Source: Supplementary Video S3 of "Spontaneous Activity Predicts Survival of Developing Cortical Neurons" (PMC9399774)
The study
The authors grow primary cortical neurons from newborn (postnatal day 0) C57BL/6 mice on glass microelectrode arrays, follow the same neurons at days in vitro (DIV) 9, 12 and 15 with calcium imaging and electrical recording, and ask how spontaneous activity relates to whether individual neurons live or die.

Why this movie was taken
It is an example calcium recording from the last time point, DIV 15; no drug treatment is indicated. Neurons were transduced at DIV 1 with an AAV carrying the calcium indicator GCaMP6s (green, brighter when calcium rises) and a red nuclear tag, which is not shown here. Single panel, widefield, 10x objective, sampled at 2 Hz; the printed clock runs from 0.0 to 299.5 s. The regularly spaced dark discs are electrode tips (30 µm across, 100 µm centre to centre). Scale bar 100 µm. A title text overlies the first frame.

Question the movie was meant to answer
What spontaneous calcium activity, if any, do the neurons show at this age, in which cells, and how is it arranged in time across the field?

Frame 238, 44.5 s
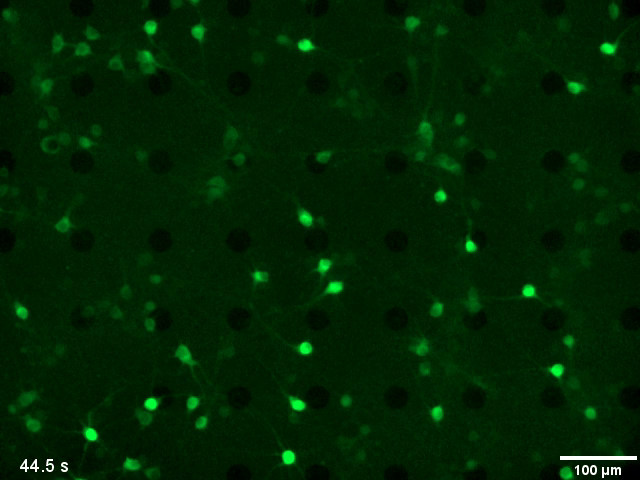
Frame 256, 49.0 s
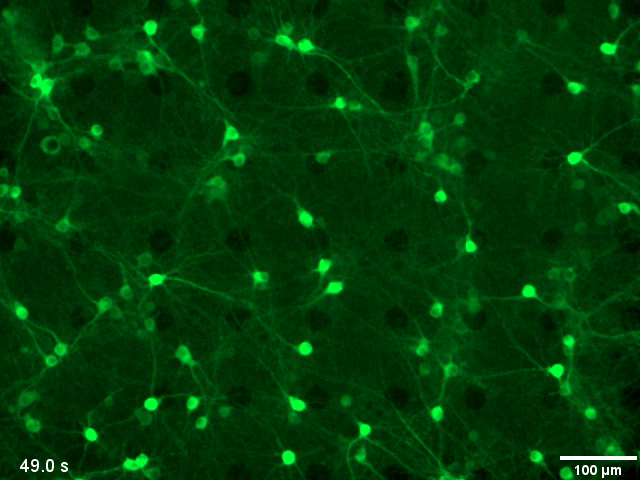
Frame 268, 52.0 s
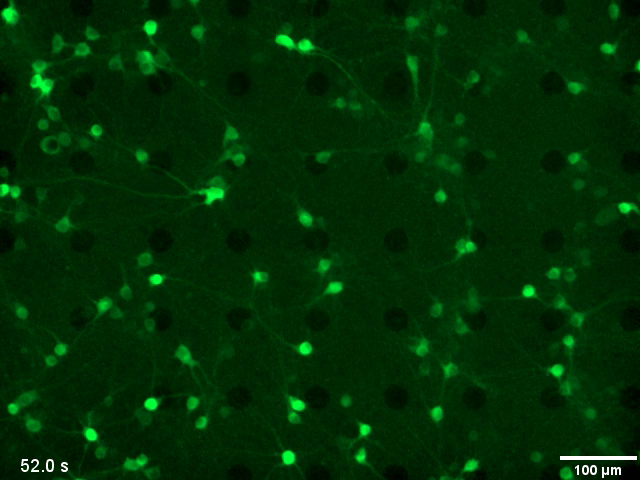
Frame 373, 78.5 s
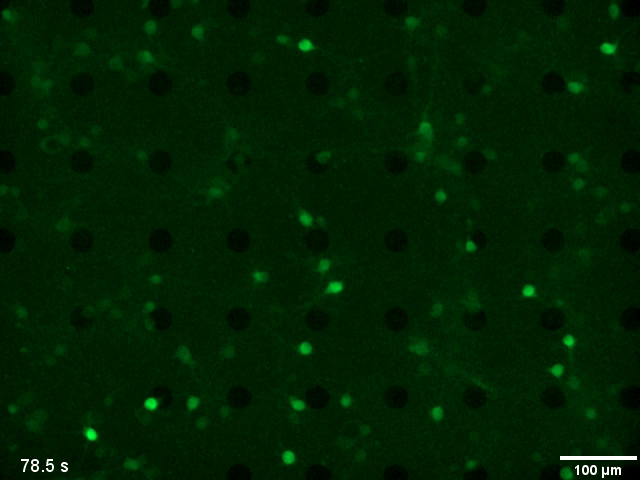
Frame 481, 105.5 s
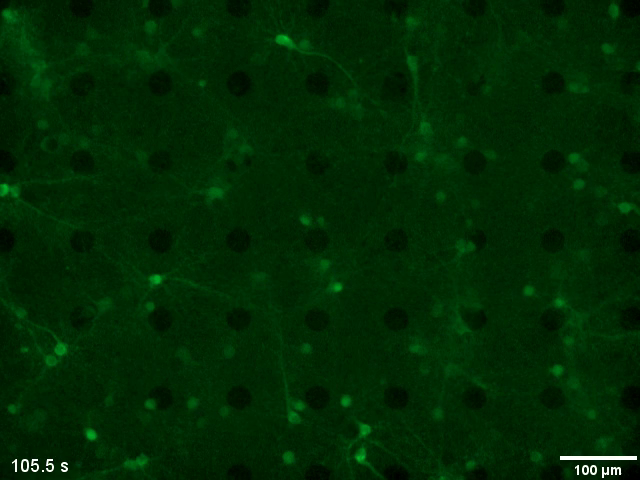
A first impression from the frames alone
The 'star-shaped neuron' is probably two overlapping cells that follow opposite assemblies. Seen: in second-group bursts (52.0, 106.0, 110.0, 171.5, 174.5 s) the signal fills a lower, irregular soma with long dendrites toward the left. In central-train bursts (21.0, 247.5 s) the brighter body is a smaller cap just above it, and the long leftward dendrites stay dark. At 52.0 and 56.5 s both bodies can be seen, the lower one bright and the cap dimmer. The notes treat this as one cell. Inference: two touching or stacked neurons belong to different assemblies, so some 'weak joining' of the star cell in trains could be its neighbour's signal. If so, the star cell is more exclusive to the second group than the notes suggest.

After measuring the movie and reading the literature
'Star-shaped neuron' is two neurons, separately active
What looks like one star-shaped neuron is two touching neurons about 18 µm apart that light up largely independently, each with a different group of cells, and the same split is already there in this dish at day 12.

First, the limits: this is one pair in one field; the original red nuclear images cannot be opened; and the word 'opposite' failed its test.

The 'star-shaped neuron' is two neurons. Between 8 and 47 s a compact upper body flickers strongly while the body beneath stays near baseline (132 versus 8 units). At 106-118 and 171-176 s the roles reverse (1 versus 177, 4 versus 175). The long leftward dendrites light with the lower body. Factorising the region, without being told where cells are, returns two footprints about 18 µm apart. Their correlation is 0.06; halves of 92 bright maxima elsewhere never fell below 0.90. The proposed refutation, a fixed ratio, fails: the ratio varies about 27-fold. Drift and clipping do not explain this.

Nuclei can be approached from print. Figure 1A carries thumbnails of this field, and its red image has a two-lobed spot close to where aligning the movie predicts the two bodies. It is tiny and its age unstated: support, not proof.

The other two movies show the same field, so they are repeats in time, not independent cultures. At DIV 12 the bodies sit at the same pixels and again differ (r = 0.10). DIV 9 is too dim for more than a hint.

How separate are they? At DIV 15, 6 of 7 lower-cell peaks and 14 of 15 cap peaks had no partner peak. Yet time with both active is not below chance: 24 samples against 13.7 expected, and 17 against 17.1 at DIV 12. They are independent rather than opposed. The lower cell also has one event inside the second train, at 274 s.

The misattribution worry is partly right. A 4-px disc on the lower body sees 8 units in the first train; a 12-px disc covering both sees 22, and the two traces' correlation rises from 0.09 to 0.59. But the 274 s joining is real.

Across other somata, 32 of 40 and 14 of 16 keep their DIV 15 preference at DIV 12; 10 switch. Same-group somata are not closer neighbours than chance (57% versus 58%), which corrects my earlier, neurite-contaminated result.

Neighbour contamination (PMC8815790) and dispersed sub-populations (PMC4815764) are known, and the source plots neighbours in different modules (Fig. 6A). What remains is a clear example. Whether such pairs affected the paper's neighbour analysis was not measured; what drives each cell is untested.

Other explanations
1. One neuron with compartment-specific calcium. For: the bodies touch. Against: each stays near baseline while the other reaches 130-180 units; two nuclear lobes in the thumbnail; both soma-sized and separate in the other two movies. About 0.02.
2. Focus or position shift. Against: drift at most 0.5 px; two peaks in one frame at 65.6 s. Below 0.01.
3. Clipping or display scaling. Against: only the lower soma clips, which cannot move the peak by 15 px. Below 0.01.
4. Two cells in one group with different threshold or gain. For: both active at 49-66 s; co-activity at or above chance; lower event at 274 s. Against: the cap, strong in trains, shows 1-4 units at 106-118 and 171-176 s while the lower cell shows 8 units in the first train; gain alone cannot give both orders. About 0.05.
5. Two cells plus a third faint process below (downward dendrites at 21, 49 and 272 s). Compatible with the main reading and not required by NMF. About 0.15.

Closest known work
Nearest: PMC9399774 (source, opened), whose Fig. 6A already plots neighbouring neurons in different functional modules at DIV 9. Different here: a touching pair resolved by pixels at DIV 12 and 15.
PMC8815790 (TUnCaT, opened passages): an active neighbour creates false transients in a cell's trace, worse in one-photon imaging, removable by targeted NMF. Same artefact; a method paper, not cultures.
PMC4815764 (opened passages): NMF of bursts in dissociated rat cortical cultures finds co-active sub-populations, some localised, others dispersed. Electrode level, no cell pair.
PMC5871355 (CNMF-E; search abstract only): demixes overlapping cells in one-photon data.
Left as new: only this example and the three-day persistence of group preference in one field.

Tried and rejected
Mutual exclusion: rejected (overlap 24 vs 13.7 expected at DIV 15; 17 vs 17.1 at DIV 12). Spatial clustering of groups: an early test on bright points gave 77% same-group nearest neighbours versus 64%, but many points were neurites; on 63 classified somata it vanished (57% vs 58%, null range 44-71%). Earlier count of 24 opposite-group close pairs: same flaw; with somata, 3 of 8 pairs within 25 px are opposite (this pair excluded), each over 20 px apart, so not touching. Third NMF unit: diffuse background. Drift and clipping: rejected. Matching the pair to Fig. 6A nodes: failed by eye.

